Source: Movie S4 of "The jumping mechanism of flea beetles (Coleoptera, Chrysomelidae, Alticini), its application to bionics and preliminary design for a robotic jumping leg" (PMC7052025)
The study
The authors use micro-CT 3D reconstructions, dissection and high-speed filming of live beetles to study how the hind leg of flea beetles works during a jump.

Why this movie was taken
It is a bench test of their proposed mechanism, in which a jump is simulated in a hind leg. The view appears to be a single colour light-microscope image of an opened leg, with no fluorescent markers. Red arrows in the first frame label the metafemoral spring (inside the femur), the triangular plate, and the elastic plate (a small structure on the inner wall of the femur near the femorotibial joint). The broad part on the right is presumably the femur and the slender part jointed to it the tibia; grey pointed objects look like handling tools. Species, tools, frame rate and scale are not stated, and no clock is printed. Many frames are repeats, so some views may be held.

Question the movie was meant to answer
How do the tibia, triangular plate and elastic plate move and lie relative to each other when a jump is simulated in the leg?

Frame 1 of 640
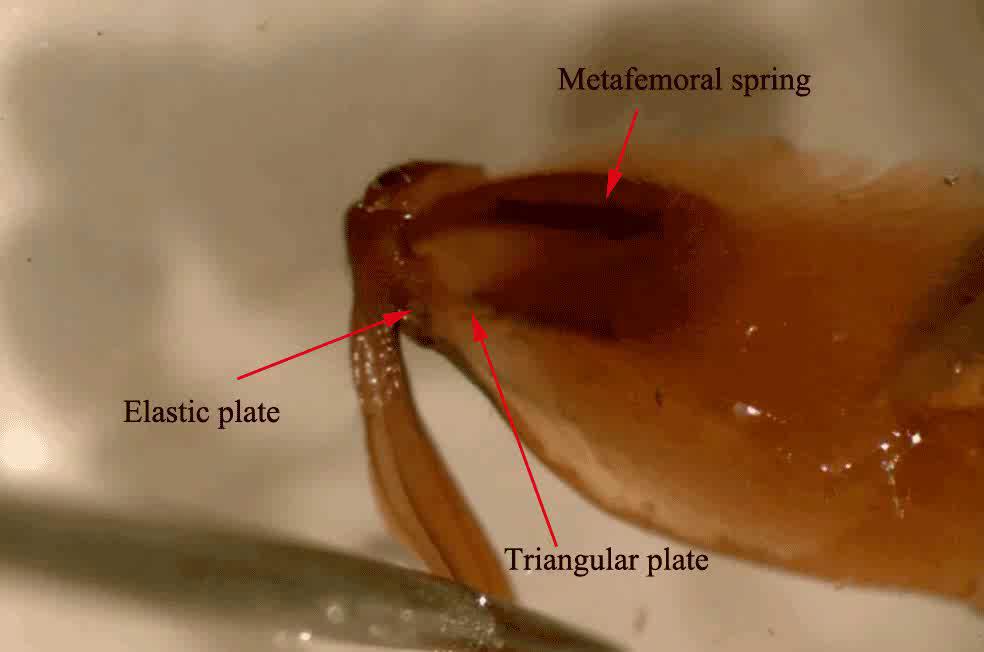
The leg is a flea beetle's hind leg, a catapult driven by muscle inside the swollen femur. In flea beetles generally, a large extensor muscle pulls on the tibia through the metafemoral spring, a stiff, curved cuticular apodeme, while a smaller flexor pulls through a tendon carrying the triangular plate. Holding the tibia flexed while the extensor contracts lets slow muscle work be stored in elastic cuticle, then released faster than muscle can shorten. The authors assign a key part of this to the elastic plate on the inner femoral wall, and this test asks how it and the triangular plate lie and move as the tibia swings.

The leg now holds a partly flexed posture: the tibia bends back beneath the femur at an acute angle, but a clear gap remains between them. The opened femur exposes the dark spring running toward the joint, with the triangular plate on the flexor side, just inside the joint and close behind the elastic plate. A tool lies across the tibia, so the joint angle is probably set from outside rather than by muscle. One still cannot show whether the plates touch or whether any elastic part is loaded.

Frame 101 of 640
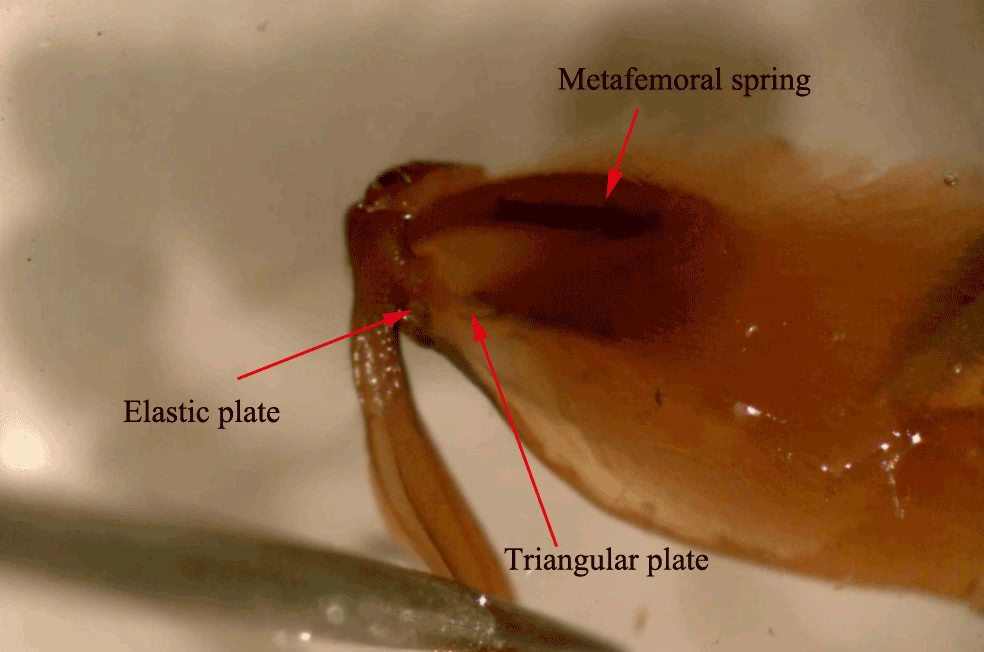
The leg is shown as one frozen image: the tibia, the spring and both plates keep exactly the same places, and only labels come and go. The stillness therefore says nothing about whether the joint is latched or any cuticle is under load.

The interval does clarify the anatomy. Outlines the authors briefly draw mark the elastic plate as a small body at the flexor-side rim of the femur, and the triangular plate as a longer piece just inside it, broad near the joint and tapering into the femur, where the flexor tendon would be expected to pull. The two outlines do not overlap, and the whole triangular plate already lies on the proximal side of the elastic plate at this partial flexion. In the authors' model of the jump this is the side from which its broad distal end bears on the elastic plate and holds back extension. The outlines only nearly meet here, so contact is not shown, and a difference in depth could still mislead.

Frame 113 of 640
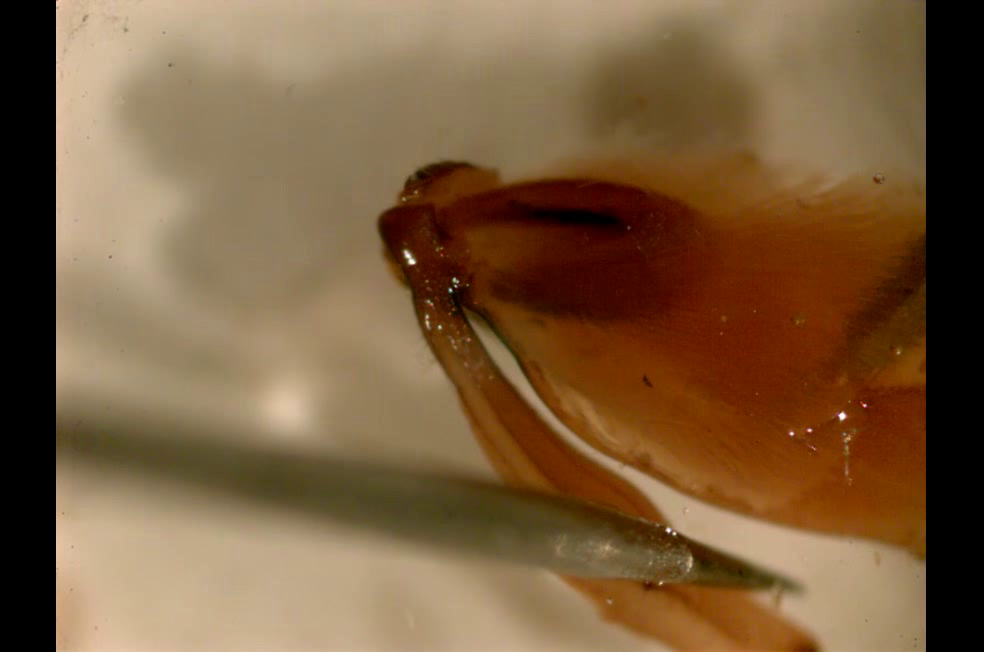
The tibia is now seen more deeply flexed, close to the cocked posture a flea beetle adopts before a jump. Its shaft lies close along the flexor edge of the femur, and its base is turned in against the femoral rim where the elastic plate sits. This is a cut from the enlarged, labelled still to running footage, so no flexion stroke was filmed; the test simply starts here, with the joint already folded. The tool crosses the shaft, so it is probably doing the flexor muscle's work.

In deep flexion the triangular plate should lie far into the femur, on the proximal side of the elastic plate. The tibial base covers the rim here, and neither plate is distinct enough to show contact. The metafemoral spring has nearly the same shape as in the still, so folding the joint has not visibly deformed it; in the living leg, loading it would also need extensor contraction.

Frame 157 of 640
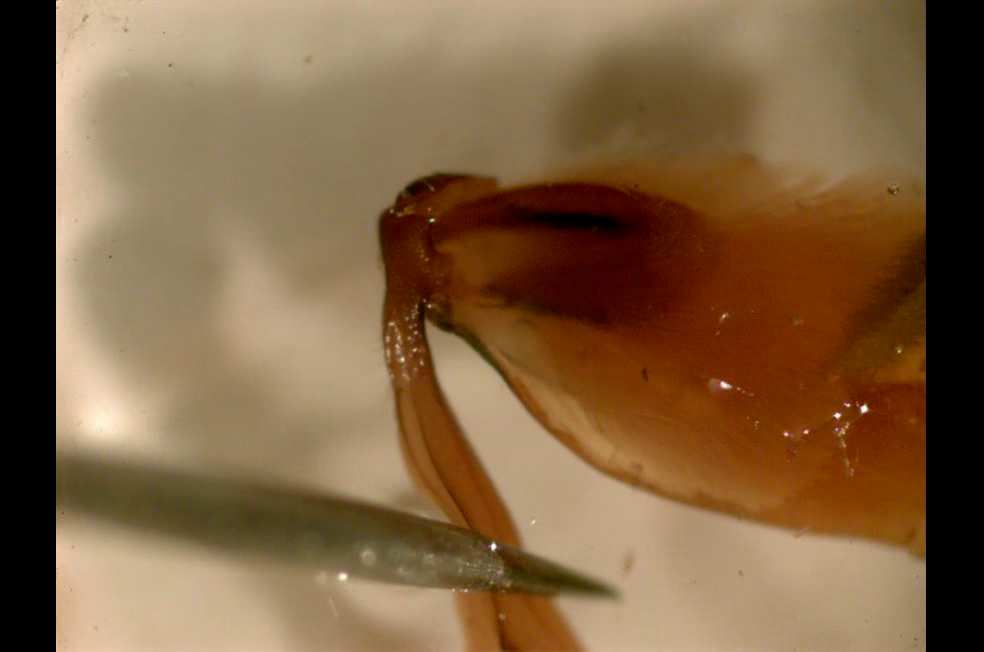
The tibia is extending, the movement that in a live beetle would drive the body off the ground. Its shaft swings about 20 degrees away from the femur's flexor edge, opening a wide wedge between them. As its base rotates at the joint, its flexor side moves out from the femoral rim, exposing a small ridged, pale-brown body.

The leg has now reached the posture of the labelled still, so the authors' outlines can be laid on this view. The elastic plate falls on the ridged body at the rim. The triangular plate falls on a narrow pale bar just proximal to it, running from the tibial base toward a dark tip inside the femur. The two lie close together without overlapping in this projection; contact cannot be judged.

The swing is gradual, without a snap, and the tool stays across the tibia throughout. It could be pulling the shaft or slowly letting an elastic recoil run, so this is not evidence of stored energy being released. The metafemoral spring keeps its shape, so this passive swing involves no obvious spring deformation.

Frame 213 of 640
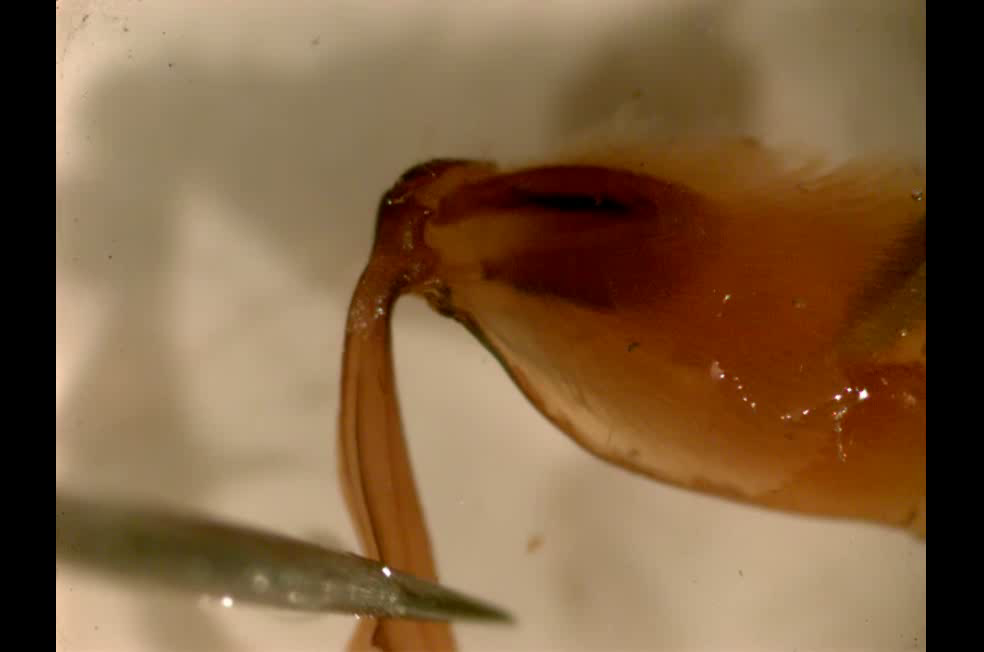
The joint continues extending until the tibia stands nearly at right angles to the femur, then begins to flex again just before this frame, leaving the shaft still more extended than in the last note. This is therefore a back-and-forth test of the hinge, not a one-way kick. The tool keeps nearly the same place on the shaft in both directions, so it probably sets the motion; elastic return could still contribute to the small reversal.

As the tibial base rolls outward, the ridged elastic plate at the flexor-side rim becomes more exposed and stays attached to the femur instead of travelling with the tibia. The bar that was outlined as the triangular plate does travel: its proximal end shifts toward the joint and toward the extensor side by roughly a quarter of the plate's length, in step with the tibial base. So the triangular plate moves with the tibia relative to a nearly fixed elastic plate, the relation the authors' model needs. Depth is not resolved, so whether the two plates rub or catch remains open. The spring keeps its shape, as expected if no extensor contraction is loading it.

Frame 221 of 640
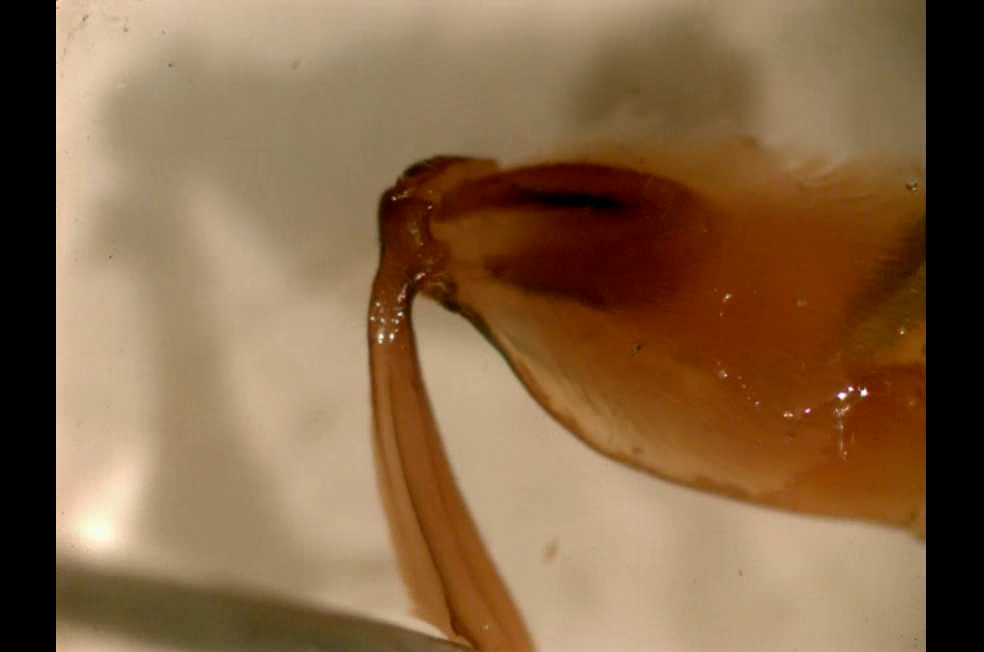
The joint keeps flexing, smoothly reversing the extension: the tibia swings roughly another 7 degrees back toward the femur's flexor edge. The tool stays in touch with the shaft but slips toward its far end, so it probably still pushes the tibia along, now on a longer lever, and nothing here requires muscle or elastic recoil.

The tibial base rolls inward with the shaft and closes on the flexor-side rim, partly covering the elastic plate. That plate keeps its place on the femur while the tibia moves past it, supporting its reading as a wall element. The triangular plate should be travelling back into the femur, but over so small an angle its shift cannot be told from small movements of the femur. The metafemoral spring stays unchanged, so this moderate flexion does not visibly strain it.

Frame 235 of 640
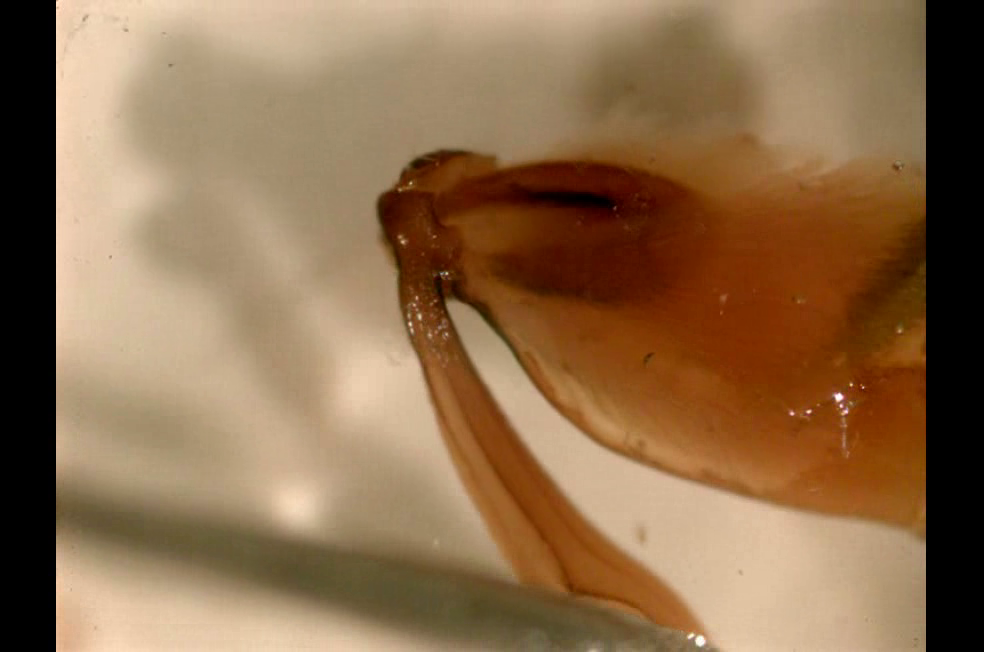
The joint keeps flexing smoothly, the tibia turning roughly another 15 degrees toward the femur's flexor edge and narrowing the wedge between them, a return toward the cocked posture. The tool advances with the broad far end of the shaft, so it is probably still driving the flexion, with no catch or sudden jump to suggest a latch.

The swing also shows the leg's lever design: the far end of the tibia sweeps a long arc while its base turns only slightly beside the femoral rim. In a jump, the same geometry would turn a short pull of the extensor apodeme into a long, fast stroke of the foot, at the price of a large force near the joint.

The tibial base now hides most of the pale body taken for the elastic plate. Any sliding or contact with the triangular plate would therefore be concealed at this angle. The metafemoral spring keeps its shape, again consistent with externally driven rotation without visible spring loading.

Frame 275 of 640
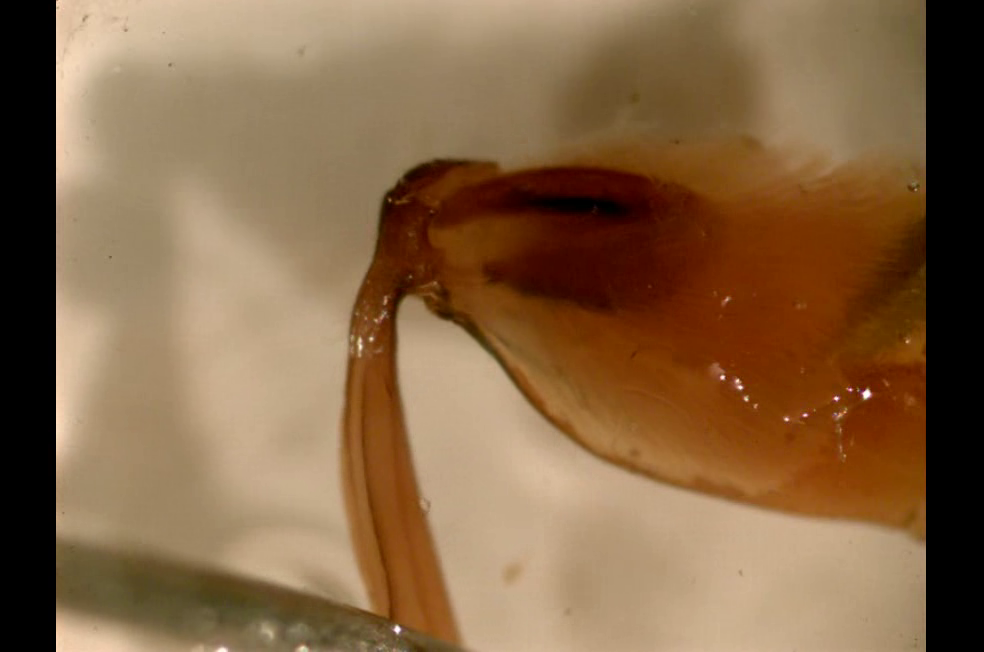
The joint flexes a few degrees further, then reverses, and the tibia extends by roughly 25 to 30 degrees, beginning another cycle of the hinge test. The swing is steady, with no delay and snap of the kind expected if a catch had held back strain and then let go. The tool draws back from the femur together with the far end of the tibia. It may be dragging the shaft, or easing off while stretched tendon or joint cuticle returns it; these views cannot separate the two.

As the tibial base rolls outward, the elastic plate at the flexor-side rim is uncovered again, still on the femur. Its repeated covering and uncovering supports its reading as a fixed wall element. The pale bar of the triangular plate also comes back into view just proximal to it, with a similar outline to that in the first extension, so the arrangement is repeatable. How far it moved in this stroke cannot be separated from the shift of the whole femur. The metafemoral spring moves slightly with the femur but keeps its shape, so extension here again needs no visible spring deformation.

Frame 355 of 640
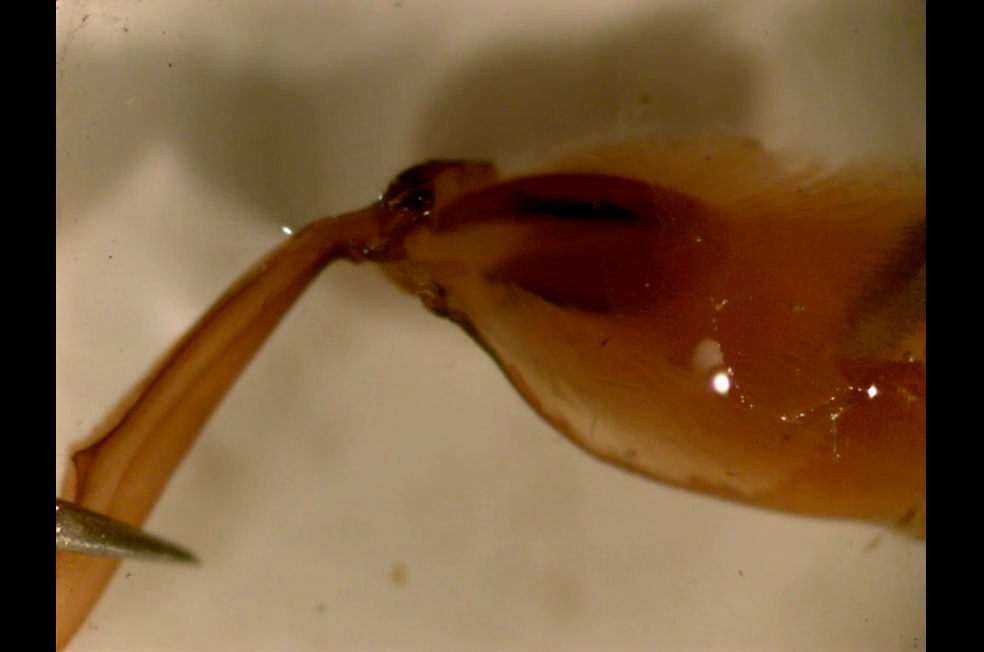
The tibia completes the extension stroke begun in the last note, swinging about another 45 degrees to an obtuse angle of roughly 120 degrees with the femur. This passes the earlier right angle, so that was not the joint's limit. The rotation is nearly steady and slows slightly at the end, with no snap. The tool travels with the shaft, just beyond a tooth on the tibia's extensor edge, so it is probably dragging the leg open.

At the joint, the tibial base turns clear of the flexor-side rim, while the ridged elastic plate stays on the femur. Pale tissue now spans the gap between rim and tibia. Within it a darker band, probably the triangular plate, runs from the tibial base back into the femur on the inner side of the elastic plate, and it is drawn a little toward the joint with the tibia. In projection its proximal part now lies level with the elastic plate instead of wholly behind it. The rest of the tissue may be stretched joint membrane, and contact between the plates is not resolved.

The metafemoral spring keeps its curve and shifts only slightly, so even this large rotation causes no visible bending of it.

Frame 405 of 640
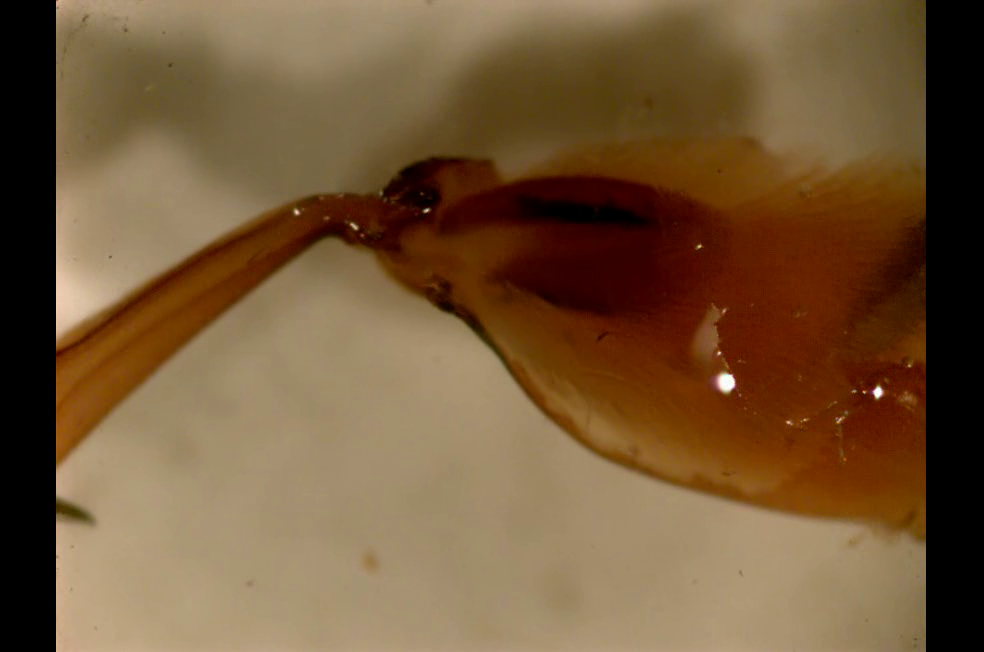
The tibia extends another 15 degrees or so, reaching roughly 135 to 140 degrees with the femur, then comes to rest. Most of the swing comes early, and the last part of the interval shows no further movement. This could be the hinge nearing its stop, where joint membrane or the flexor tendon tightens, or simply the operator pausing. The tool moves with the far shaft, and its tip now lies clear on the flexor side. It may still cross the tibia out of view, so this is not a free release.

With the shaft swung out, the tibia's curved neck is fully exposed, a bend that probably helps the leg fold against the swollen femur when cocked. The pale tissue still spans from the neck to the femoral rim, where the elastic plate keeps its place. The band taken for the triangular plate is drawn further toward the joint beside it, so it continues to follow the tibia. The metafemoral spring keeps its curve but starts to move as a body, a little way into the femur and away from the extensor edge. The tibia is probably pushing it through the extensor attachment, which is displacement rather than visible strain.

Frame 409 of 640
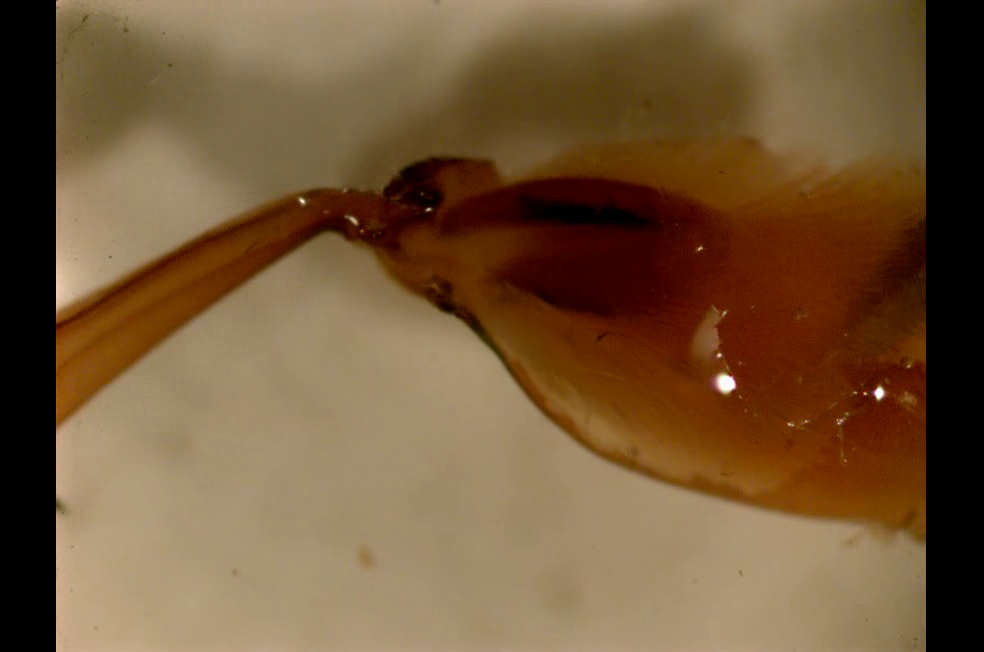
The tibia starts extending again, opening another 5 degrees or so to roughly 140 to 145 degrees with the femur. The pause in the last note was therefore not the hinge's end stop; the operator probably paused. The turn builds over these few frames with no snap, and the tool's tip retreats in the same direction as the far shaft, so the leg is probably still being drawn open from outside.

The tibial neck lifts and pivots about the dark joint region, while the femoral rim and the elastic plate stay put, as expected for a wall element. The pale tissue between them shows no clear new stretch or tear, so the joint still yields to extension. The band taken for the triangular plate should be drawn slightly further distally, too little to resolve over this angle. The metafemoral spring keeps its curve and barely moves.

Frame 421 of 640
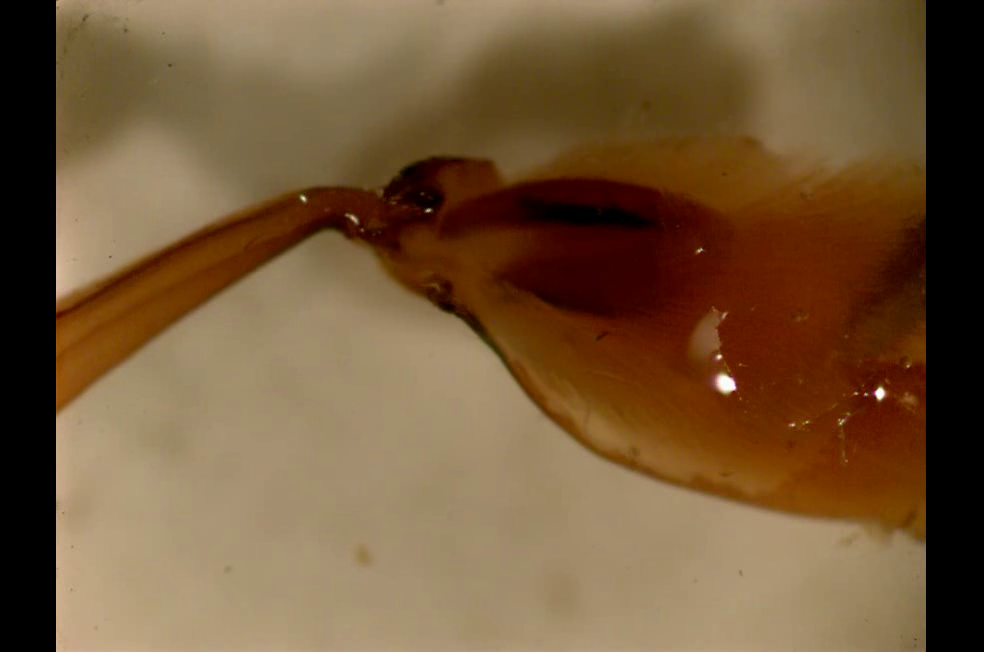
The tibia nearly stalls, gaining only about 1 degree to stay near 145 degrees with the femur. Rising resistance from joint membrane or the flexor tendon near the end of travel could explain that, as could an operator moving in steps. The tool's tip has withdrawn from view, so the driving force is no longer visible; its retreat along with the shaft still favours an external pull over recoil. That the shaft holds its angle without drifting back also shows no strong elastic return, unless the hidden tool is still restraining it.

The pale tissue, the elastic plate, the band taken for the triangular plate and the metafemoral spring show no clear change, as expected for so small a rotation. The interval says little more about how the two plates lie relative to each other.

